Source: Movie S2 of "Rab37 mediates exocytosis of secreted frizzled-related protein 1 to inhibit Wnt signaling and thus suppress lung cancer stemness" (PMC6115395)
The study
The authors work on Rab37, a small GTPase of the Rab family (proteins that regulate vesicle transport), in human lung cancer cells. They change the amount or the nucleotide state of Rab37 and examine SFRP1, a secreted protein that antagonises Wnt outside the cell, along with Wnt signalling and stem-like properties.

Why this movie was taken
It is one of four live-cell movies comparing empty vector, wild-type Rab37, the constitutively active Q89L mutant and the dominant negative T43N mutant. This one shows PC-14 lung cancer cells stably expressing Flag-tagged wild-type Rab37 and transfected with GFP-tagged SFRP1 16–18 h before imaging. Green is GFP-SFRP1; Rab37 itself is not visible as a separate colour. Imaging is by TIRF microscopy (100x objective), which lights only a layer about 100–200 nm deep next to the glass, at and near the plasma membrane. Single panel, one frame every 3 s for about 2 min; the clock at lower left shows minutes and seconds. Scale bar 20 µm.

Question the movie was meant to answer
How is the GFP-SFRP1 signal near the plasma membrane distributed in cells with wild-type Rab37, and how does it behave over time, if it changes at all?

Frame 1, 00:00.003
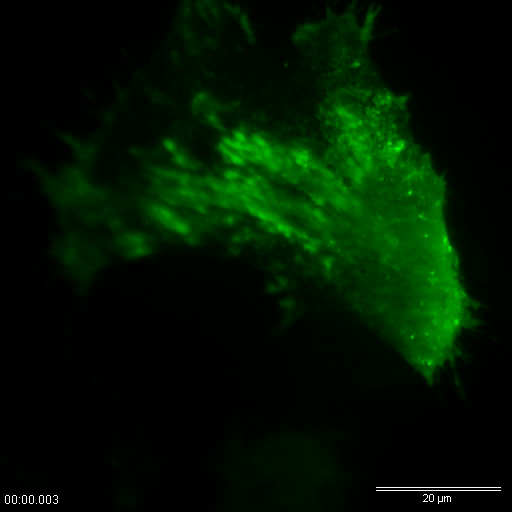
This PC-14 lung cancer cell is making GFP-SFRP1, a Wnt antagonist that works only after it leaves the cell. Secreted proteins like this enter the ER, pass through the Golgi and travel in vesicles to the plasma membrane, where SNARE-driven fusion releases them; SFRP1 outside can then bind Wnts, and it also binds heparan sulfate on cell surfaces. Rab GTPases in their GTP-bound state recruit effectors that move, tether and dock vesicles. The experiment asks whether extra wild-type Rab37, which can still cycle between GTP and GDP, brings SFRP1 carriers to the membrane and how they behave there.

At the start, the cell already holds plenty of SFRP1 within about 200 nm of the glass. Small bright puncta, probably single or clustered carriers, lie along the broad convex margin and crowd into the neighbouring lobe. Between them a diffuse signal could be SFRP1 in cortical ER, on the cell surface or released beneath the cell. Coarse parallel streaks in the arm extending away probably mark where the ventral membrane presses closest to the glass, or surface-bound SFRP1, rather than vesicles. Thin protrusions at the edges, filopodia or retraction fibres, also carry signal. One frame cannot show whether any punctum is arriving, docked or fusing.

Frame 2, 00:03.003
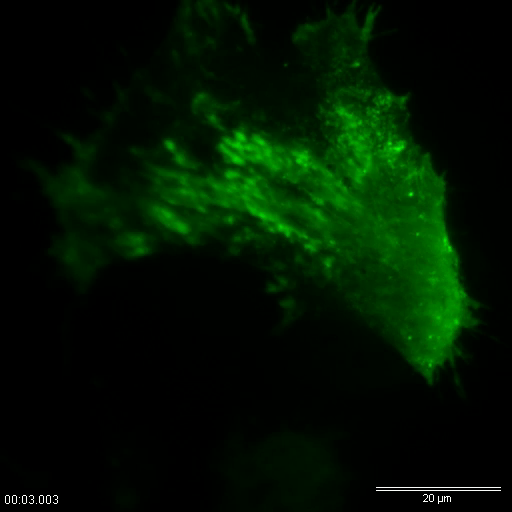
The SFRP1 puncta in the broad lobe are already turning over within 3 s, while the rest of the cell's signal stays put, so the small spots behave like mobile carriers and the coarse streaks do not. One punctum near the upper convex margin holds its position but brightens, as a tethered carrier would if it settled closer to the membrane; added cargo or an early step of fusion could look similar. A spot just below it dims in place, and a pair farther down the margin fades. Between them, one spot is lost and another appears about 1.4 µm deeper in the lobe, which is either one carrier moving at roughly 0.5 µm/s, compatible with motor-driven transport, or two separate carriers.

No fading spot leaves a clear spreading halo, so retreat from the thin TIRF layer explains the losses as well as secretion does. The unchanged streaks and protrusions support reading them as stable contact or surface-bound signal.

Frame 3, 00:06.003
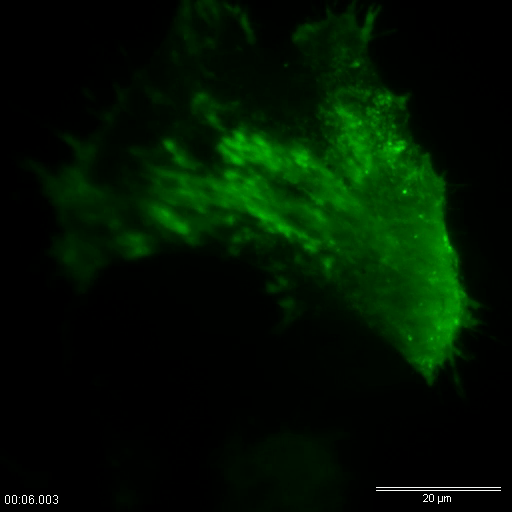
The SFRP1 carriers are moving independently of one another: one travels along the ventral cortex while its neighbours stay almost still. The brightest isolated punctum near the upper convex margin, probably the one that had brightened in place, has shifted about 1.1 µm inward, away from the edge. That averages nearly 0.4 µm/s, and the punctum stays compact and bright. If it is the same carrier, its earlier brightening was neither fusion nor stable docking; it was probably a brief pause or an approach to the membrane. Travel over this distance in 3 s fits motor-driven transport along a microtubule or actin track better than free diffusion of a vesicle.

Of the two fainter puncta below it, the upper stays in place and looks slightly sharper, as a tethered carrier might, while the lower shifts only about 0.5 µm. The pair near the pointed tip also holds its position. No carrier clearly releases its SFRP1, and the broad streaks keep their pattern.

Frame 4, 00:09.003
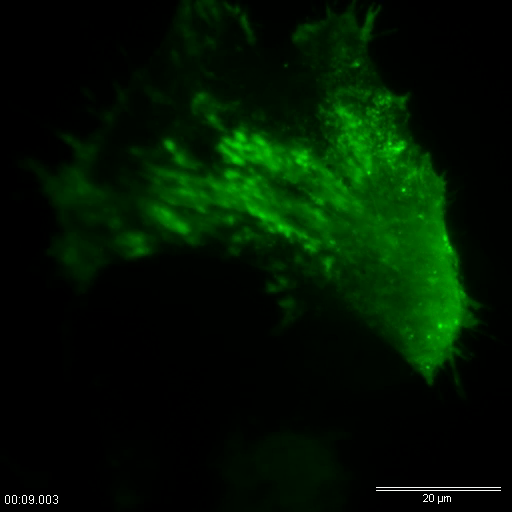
The SFRP1 carriers keep exchanging at the ventral cortex, but the one that had just run inward now slows sharply. It shifts only about 0.3 µm in 3 s, compared with 1.1 µm before, and stays compact though slightly dimmer. That stop-and-go pattern suits a vesicle that pauses between motor-driven runs or is caught by a tether or cortical actin; the frames cannot separate these.

Of the two puncta below it, the upper holds its place again, which makes tethering more likely, while the lower is almost lost. Nearer the pointed tip, a long-visible bright spot dims, while a punctum brightens close to the lower convex margin and another at the tip itself. These are probably carriers entering the thin illuminated layer, or moving closer to the membrane within it. At the base of the neighbouring lobe, one punctum brightens with little displacement. No loss shows a spreading cloud, although a fast release could be over between frames.

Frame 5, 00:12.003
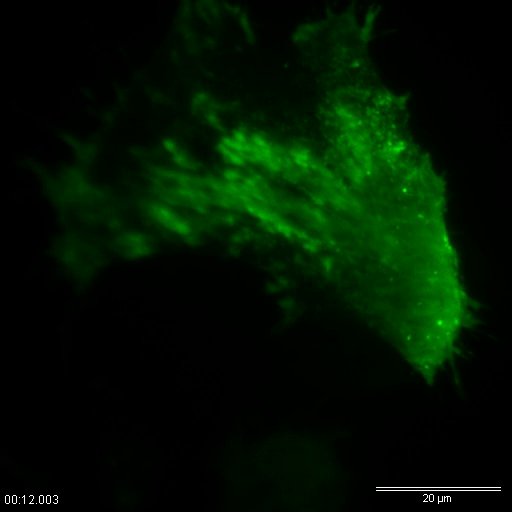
The SFRP1 carrier that ran inward has now all but stopped. It moves only about 0.2 µm in 3 s, so its run has ended in a longer pause close to the membrane, where a tether or cortical actin could hold it. It brightens again, but the streaks blur in the same 3 s, as they did at 0:06, so a focus change explains that better than an approach to the membrane; it has not visibly released its cargo. The upper of the two puncta below it still keeps its place, which further supports tethering.

Other carriers are still exchanging. The bright punctum near the lower convex margin shifts about 0.5 µm along the edge while staying compact, and two faint puncta become clearer deeper in the lobe, probably vesicles nearing the thin illuminated layer. The punctum at the base of the neighbouring lobe dims without moving, and the one at the tip also fades, with no spreading cloud at either, so retreat, release and the change of focus all remain possible. The streaks keep their arrangement.

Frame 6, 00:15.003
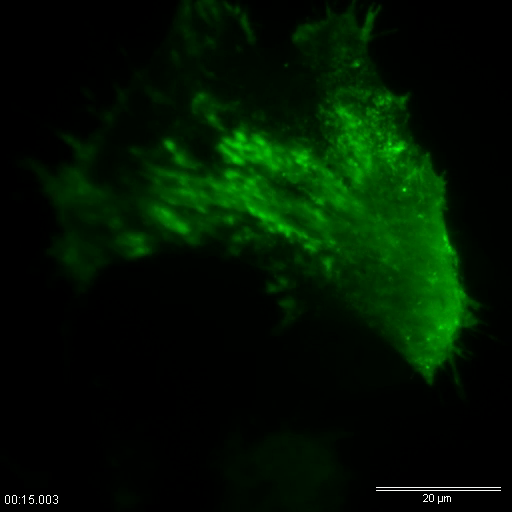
SFRP1's two pools near the membrane now separate more clearly: the broad streaks sharpen along the whole arm, while several compact carriers in the lobe dim. The streaks were also sharp at 0:03 and 0:09 and blurred at 0:06 and 0:12, and such regular alternation points to a focus change in the imaging rather than to SFRP1 moving. The two pools probably sit at slightly different depths, but the direction of focus is unknown, so this does not show which lies nearer the glass. The carriers' dimming here is weak evidence for secretion.

Some differences are local. The carrier that ran inward stays within about 0.4 µm of where its run ended at 0:06, so its pause has lasted about 9 s, consistent with a tether or cortical trap. The bright punctum near the lower convex margin dims by about half as it shifts some 0.8 µm toward the tip, and the one at the base of the neighbouring lobe is lost; neither leaves a spreading cloud. A small punctum becomes visible among the streaks, either a carrier entering the illuminated layer or one brought into focus.

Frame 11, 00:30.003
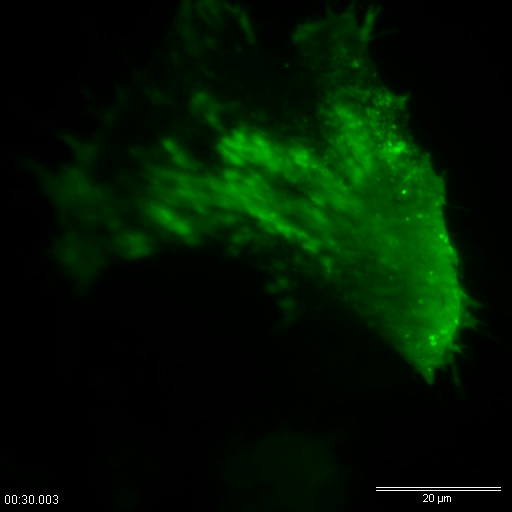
SFRP1 carriers are gathering near the pointed tip. Where a few scattered puncta lay at 15 s, one brightens by 18 s and a tight group builds by 24–27 s, with two bright puncta less than 1 µm apart that persist to 30 s. The group stays bright while the streaks sharpen and blur in alternate frames, so a focus change alone does not explain it. Carriers probably arrive there and are held by tethers or cortical actin, or sink closer to the membrane; Rab37 could contribute, but it is not visible here.

The carrier that had run inward has drifted less than about 0.4 µm in 15 s, so its pause is now long-lived, which favours tethering over a gap between motor runs. The punctum below it still keeps its place, and a new one appears about 2.5 µm inward of that at 18 s and stays within about 0.6 µm, so carriers also arrive and settle outside the tip. Several puncta along the convex margin persist. None leaves a spreading cloud, so accumulation is clearer than release.

The streaks' regular sharpening and blurring marks an alternating focus, which limits what any single brightening or dimming can say about the carriers' depth.

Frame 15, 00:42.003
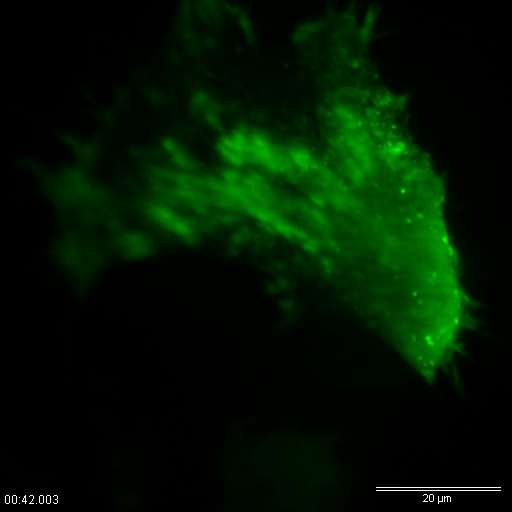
SFRP1 carriers at the ventral cortex now show two behaviours side by side: most are held in place while a few still travel. The one that ran inward early on wanders within about 0.5 µm for 12 s and partly retraces its path. Of the two fainter puncta below it, the one nearer the margin barely moves, while the inner one wanders by up to about 0.6 µm. Such confinement suits tethers or a cortical actin cage better than slow transport. The group near the pointed tip also persists, shifting about 0.5 µm, so that accumulation lasts.

In the lower lobe, a compact carrier becomes visible at 36 s beside a stationary one. It covers about 0.9 µm in its first 3 s (0.3 µm/s) and then about 1.5 µm between 39 and 42 s, heading away from the tip. If it is one vesicle, roughly 0.5 µm/s again fits motor-driven transport, so arrival near the membrane does not commit a carrier to staying or fusing.

The streaks only sharpen and blur with focus, and no carrier shows a clear spreading release. Retention is therefore better supported here than secretion, and Rab37's part in it cannot be judged without the comparison cells.

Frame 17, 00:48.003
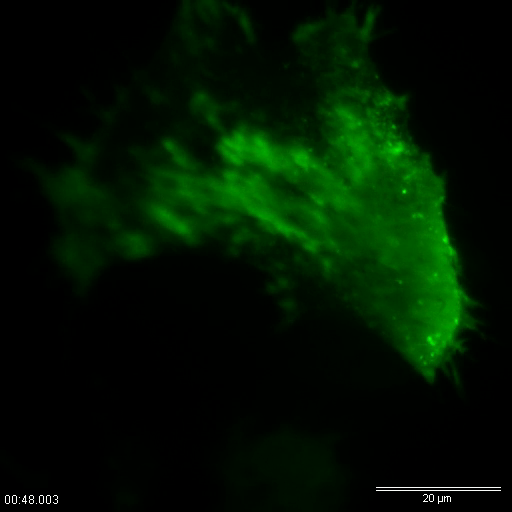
The SFRP1 carrier that set off in the lower lobe keeps travelling inward, away from the tip and the convex margin. It covers about 2 µm in the first 3 s (roughly 0.7 µm/s), then about 0.9 µm in the next 3 s. This fairly directed run over successive intervals strengthens the case for a motor on a cytoskeletal track. The carrier stays compact but dims during its fastest step, perhaps rising out of the thin illuminated layer, and slows beside a faint carrier that has stayed in that part of the lobe since at least 0:27. The stationary carrier it set off beside hardly moves, so the whole cortex is not drifting.

Confinement is also reversible: one of the two fainter puncta below the early runner shifts about 1 µm toward its partner, then settles beside it. The partner and the early runner stay within about 0.3 µm, so tethers or an actin cage probably act carrier by carrier. The group near the tip rearranges slightly but persists. No carrier shows a spreading release, so secretion remains undemonstrated here.

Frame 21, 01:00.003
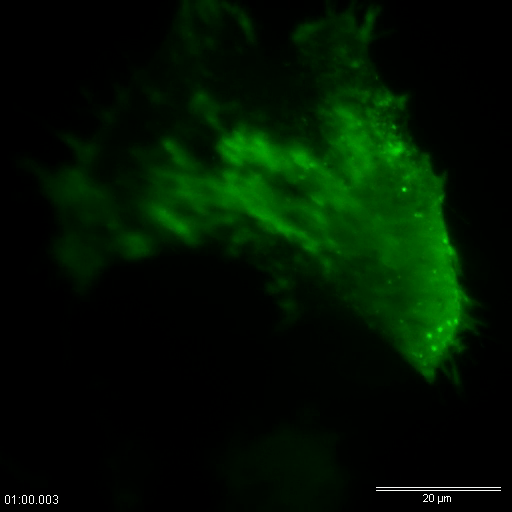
SFRP1 carriers in the group near the pointed tip loosen their clustering, so this collection is dynamic rather than a fixed docking site. At 48 and 51 s they are packed together; by 54 s two bright puncta have separated, and at 60 s several form a row reaching about 5 µm along the convex margin, ending at a punctum that has sat on the margin throughout. Existing carriers may have spread along cortical tracks while others arrived or sank closer to the membrane; the sampling is too coarse to match each one. The region keeps its carriers while individuals move.

Deeper in the lobe, the runner that slowed beside a faint carrier does not stay with it. Two puncta, probably these same two, stand about 2 µm apart at 51 s and 4 µm at 54 s, then lie within 2 µm at 60 s. If so, transport can reverse, perhaps through opposing motors, although their identities could have swapped when they met. The early runner, in contrast, stays within about 0.7 µm, and the pair below it holds position, so local restraint persists. No carrier shows a clear spreading release.

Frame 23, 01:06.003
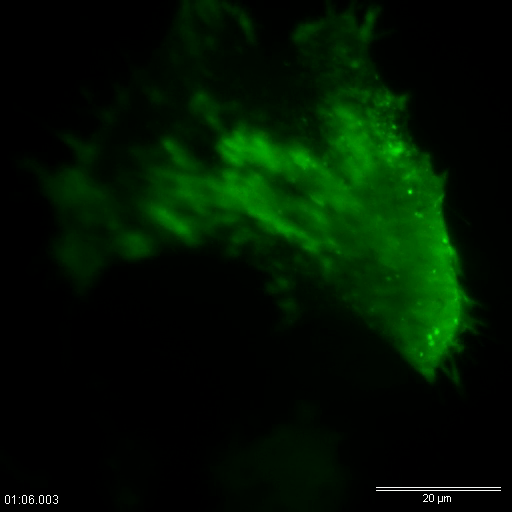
The SFRP1 carriers can leave long pauses: the early runner, held within about 0.7 µm for most of the last minute, now heads back toward the convex margin. It covers about 0.4 µm and then 0.6 µm in successive 3 s intervals, staying compact and bright. The nearby pair merely changes orientation, so the whole cortex is not drifting. At up to 0.2 µm/s, this is slower than its first inward run; short motor-driven steps or movement with loosening cortical actin are both possible. Its long pause was therefore not a commitment to fuse.

Near the tip, the row of carriers breaks up by 63 s and several puncta lie within about 2–3 µm at 66 s, while one stays at the margin. Regrouping is plausible, but one spot in the row also disappears, without a spreading cloud. Deeper in the lobe, the two faint puncta have nearly stopped, about 1.5 µm apart. Carrier exchange and confinement continue, while release remains unproven.

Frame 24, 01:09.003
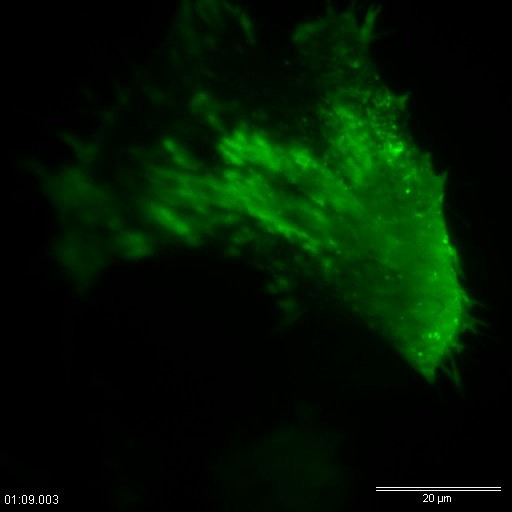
The SFRP1 carrier that ran inward early on has turned back again: after stepping toward the convex margin, it moves about 0.4 µm inward in 3 s, still compact but dimmer. Its move toward the margin now looks like part of a back-and-forth excursion. Opposing motors, or a loose tether in moving cortical actin, could produce this; neither delivers the carrier to a visible fusion.

Near the tip, the carriers rearrange from a triangle into a short row about 2 µm long, so they stay in the same region while individuals shift by up to roughly 1 µm. The faint pair deeper in the lobe separates only slightly, to about 2 µm, and a margin punctum stays put, so restraint remains local.

The pair below the early runner keeps both its place and its contrast even though the streaks sharpen at the same moment. The early runner's dimming is therefore not shared by its nearest neighbours, and a small retreat from the membrane is possible alongside the focus change; no SFRP1 spreads from it.

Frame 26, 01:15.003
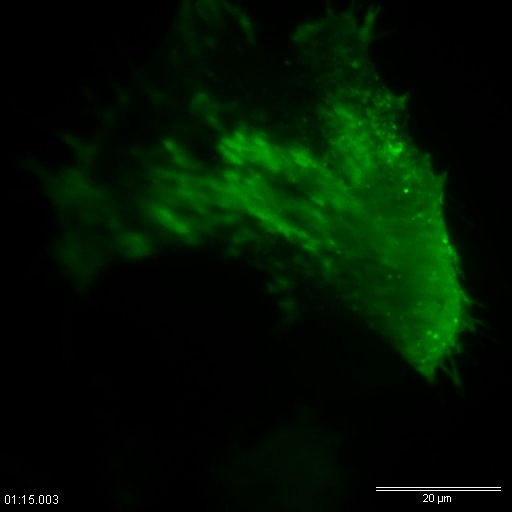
The SFRP1 carriers settle back into local confinement, and the early runner ends its excursion. It moves only about 0.2 µm over 6 s and is brighter than at 1:09. Because the streaks are similarly sharp and the diffuse signal around it is no stronger, this brightening is probably a small approach to the membrane rather than focus. It stays compact, so it has not visibly fused.

The pair below it keeps its place, though it dims a little and its members stand about 1 µm apart by 1:15. A further punctum becomes clear between that pair and the convex margin at 1:12 and persists, probably a carrier arriving or moving closer to the membrane. The two faint carriers deeper in the lobe draw together, from about 2 to 1.6 µm apart, as short opposing steps or loose tethering would allow.

Near the tip, the short row has reduced to two bright puncta about 1.2 µm apart by 1:12, and they persist; a spot closer to the tip fades by 1:15. Neither loss leaves a spreading cloud, so merging, retreat or a fast fusion missed between frames all remain possible.

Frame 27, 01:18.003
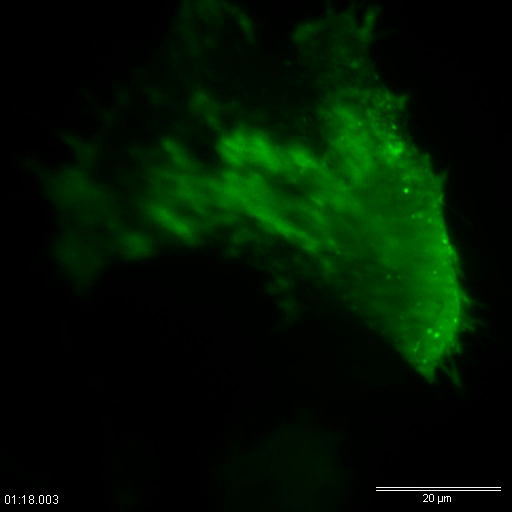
The SFRP1 carriers stay held at the ventral cortex through this interval, with no directed runs. The early runner does not measurably move or brighten, and the pair below it keeps both its spacing and its orientation. The two bright puncta near the tip also remain about 1.3 µm apart. The faint pair deeper in the lobe separates by only about 0.2 µm, so it has stopped drawing together. Tethers or a cortical actin cage explain this shared stillness well, and earlier frames show that such restraint can be temporary.

Several other carriers look brighter with little movement, including the tip pair, the punctum just inside the convex margin and one closer to the tip. The streaks blur over the same 3 s, so a focus shift toward the carriers' depth probably accounts for much of this. Approach to the membrane or added cargo is therefore not established, and none of these carriers shows SFRP1 spreading away, as release would.

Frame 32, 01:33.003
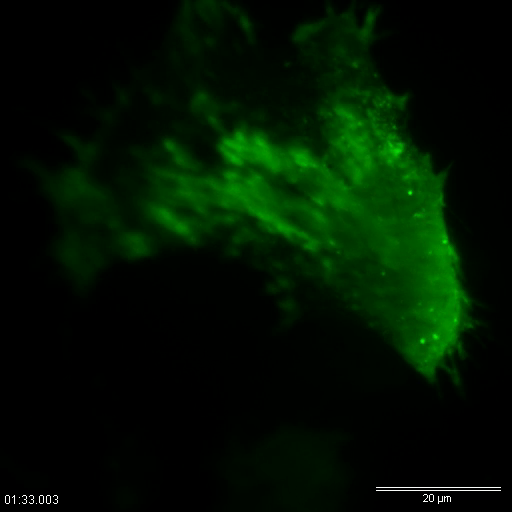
The SFRP1 carriers leave the shared stillness of the last note within seconds, so that restraint was brief and is released carrier by carrier. The early runner steps about 0.6 µm toward the convex margin by 1:21, then stays put and bright for 12 s, consistent with re-tethering or an actin trap.

Near the tip, one of the two bright carriers stays almost still while its partner leaves its place by 1:24; a dimmer punctum then lies about 1.4 µm farther from the tip and may be the same vesicle. At 1:27 a bright carrier becomes visible about 3.6 µm from the stationary one and travels toward the tip at roughly 0.3 µm/s, until 2.2 µm separates them at 1:33. It brightens steadily as it goes, against a background that changes much less, so it is probably moving closer to the membrane as it arrives. A new arrival fits best; the departed partner reversing is also possible.

The faint deeper pair parts to about 3 µm by 1:24, and only one carrier remains from 1:27. Below the early runner, the pair becomes a short elongated signal, perhaps closely apposed vesicles or a tubule. No loss shows spreading SFRP1, so exchange is clear but secretion is not.

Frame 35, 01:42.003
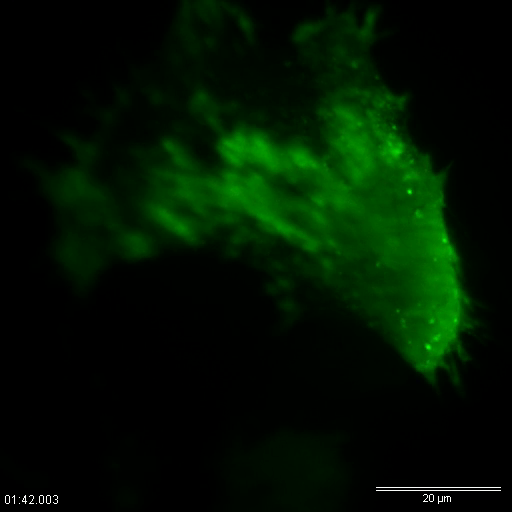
The SFRP1 carriers near the tip and deeper in the lobe travel in different directions while others stay held, so transport is local to each carrier. The bright one that became visible near the tip at 1:27 moves about 1.3 µm farther toward the tip in 9 s, slowing from roughly 0.2 to 0.1 µm/s after its earlier 0.3 µm/s, while its neighbour stays within about 0.3 µm. A steady approach that decelerates as the carrier stays bright suits delivery along a track followed by capture at the cortex; slow actin-linked drift is also possible.

The remaining deeper carrier rests until 1:36, then moves about 1.2 µm away from the tip by 1:39 (0.4 µm/s) before slowing, which suits a brief motor-driven run. The early runner keeps its place.

Faint puncta become clear in a short row inward of the tip group at 1:39 and persist. Two nearer the margin vanish then, but one reappears at the same place at 1:42; the streaks sharpened at 1:39, so focus or brief retreat explains this better than release. The elongated signal below the early runner rounds up, favouring clustered vesicles over a stable tubule.

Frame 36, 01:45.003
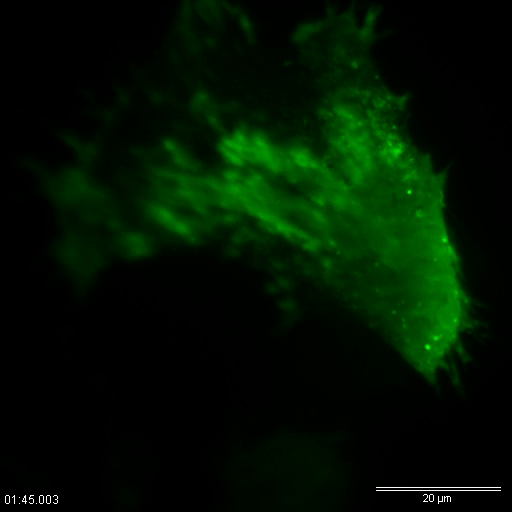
The SFRP1 carriers are mostly held again over these 3 s, with only one clear step among them. The early runner, the signal below it and the bright carrier nearest the tip move by little more than 0.1 µm, and that tip carrier and its neighbour stay about 2 µm apart. The tip carrier's approach has therefore ended in arrest, consistent with tethers or cortical actin. The deep carrier that ran at 1:39 has also slowed to about 0.2 µm in this interval, so it pauses near the membrane without being lost. Between it and the tip, a second small carrier steps about 0.6 µm farther from the convex margin (roughly 0.2 µm/s), as a short motor-driven step or a slipping tether would allow; a faint punctum becoming visible nearby makes its identity slightly uncertain.

The punctum a few micrometres inward of the tip pair is lost without spreading SFRP1. The streaks sharpen at the same moment, as they did when carriers in this region vanished at 1:39, so a focus shift or retreat from the membrane explains the loss as well as fusion does. Secretion remains unproven.

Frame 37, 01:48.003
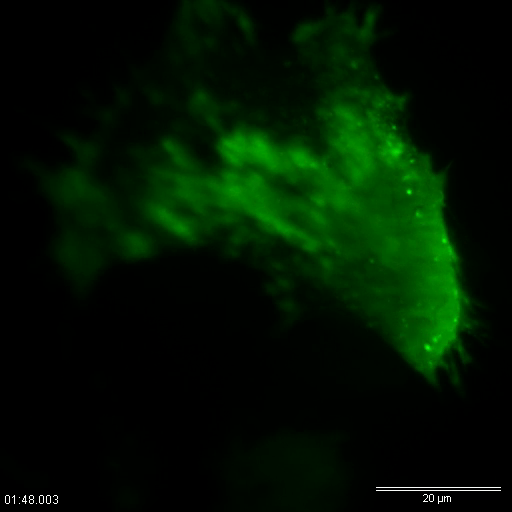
The SFRP1 carriers remain mostly held at the ventral cortex, while exchange continues deeper in the lobe. The early runner does not measurably move, the signal below it and the punctum on the convex margin shift by no more than about 0.2 µm, and the two carriers near the tip keep their places to within about 0.3 µm. Deep in the lobe, the carrier that had paused at 1:45 resumes its run. It moves about 1 µm farther from the margin (roughly 0.3 µm/s) in its earlier direction and stays compact, as renewed motor-driven transport would allow.

The second small carrier, between it and the tip, is lost without spreading SFRP1. Other faint spots near it dim too as the streaks blur, so focus may contribute, but retreat from the membrane, rapid transport or a fusion missed between frames all remain possible. At the base of the neighbouring lobe, the diffuse signal rises and most puncta lose contrast, as a focus shift would produce. One punctum at the edge there brightens against that trend, probably by moving closer to the membrane.

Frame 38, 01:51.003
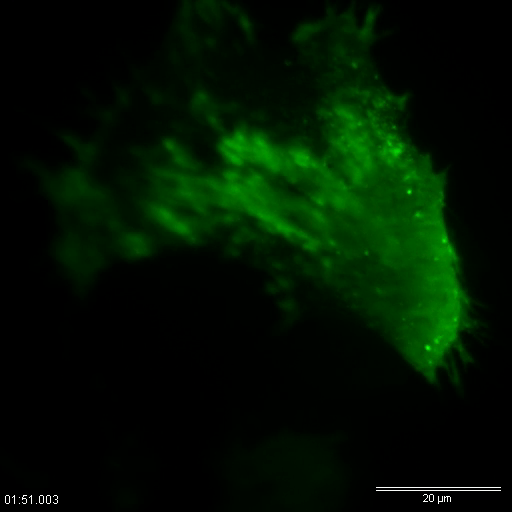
The SFRP1 carriers show their contrast most clearly here: one speeds up deep in the lobe while its neighbours at the cortex stay held. The deep carrier moves about 1.6 µm farther from the convex margin and the tip, roughly 0.5 µm/s after 0.3 µm/s in the previous interval. This is its second successive step since it paused at 1:45, in the same direction as its run at 1:39, and it stays compact; a motor on a cytoskeletal track is therefore more likely than a slipping tether. The carrier is moving away from the margin rather than settling there.

The early runner, the margin punctum and the two tip carriers shift by no more than about 0.3 µm, so tethers or cortical actin still restrain them individually. The punctum between the early runner and the neighbouring lobe, which had brightened at 1:48, is lost without spreading SFRP1. Puncta beside it sharpen in the same 3 s and it was visible when the streaks were last sharp, so focus does not readily explain this loss. Retreat from the membrane, rapid transport or a fusion too quick for this sampling all remain possible.

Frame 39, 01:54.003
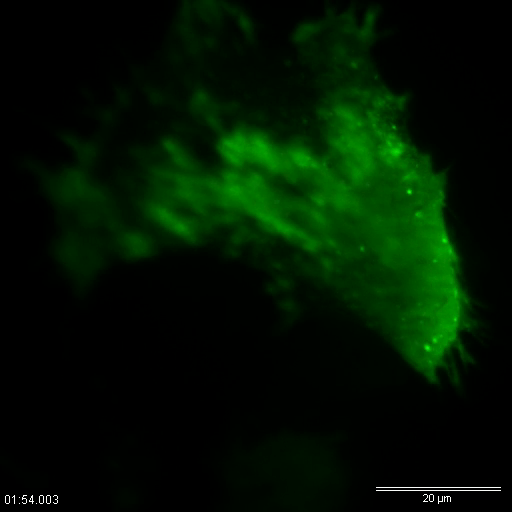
The SFRP1 carrier deep in the lobe keeps travelling, though more slowly, while the carriers nearer the convex margin stay held. It moves about 1 µm farther from the margin and the tip, roughly 0.3 µm/s after 0.5 µm/s. This third successive inward step since its pause at 1:45, still as a compact vesicle, strengthens the case for a motor on a cytoskeletal track, with a varying load or brief pauses probably setting its pace. It also looks slightly brighter, but the diffuse signal rises around it as the streaks blur, so this gain says little about an approach to fusion.

The early runner and the bright margin punctum do not measurably move. One of the two tip carriers also stays put while the other edges about 0.4 µm toward it, within the range expected for a loose tether or actin cage. No carrier releases a spreading cloud of SFRP1, so retention and inward transport remain better supported than secretion.

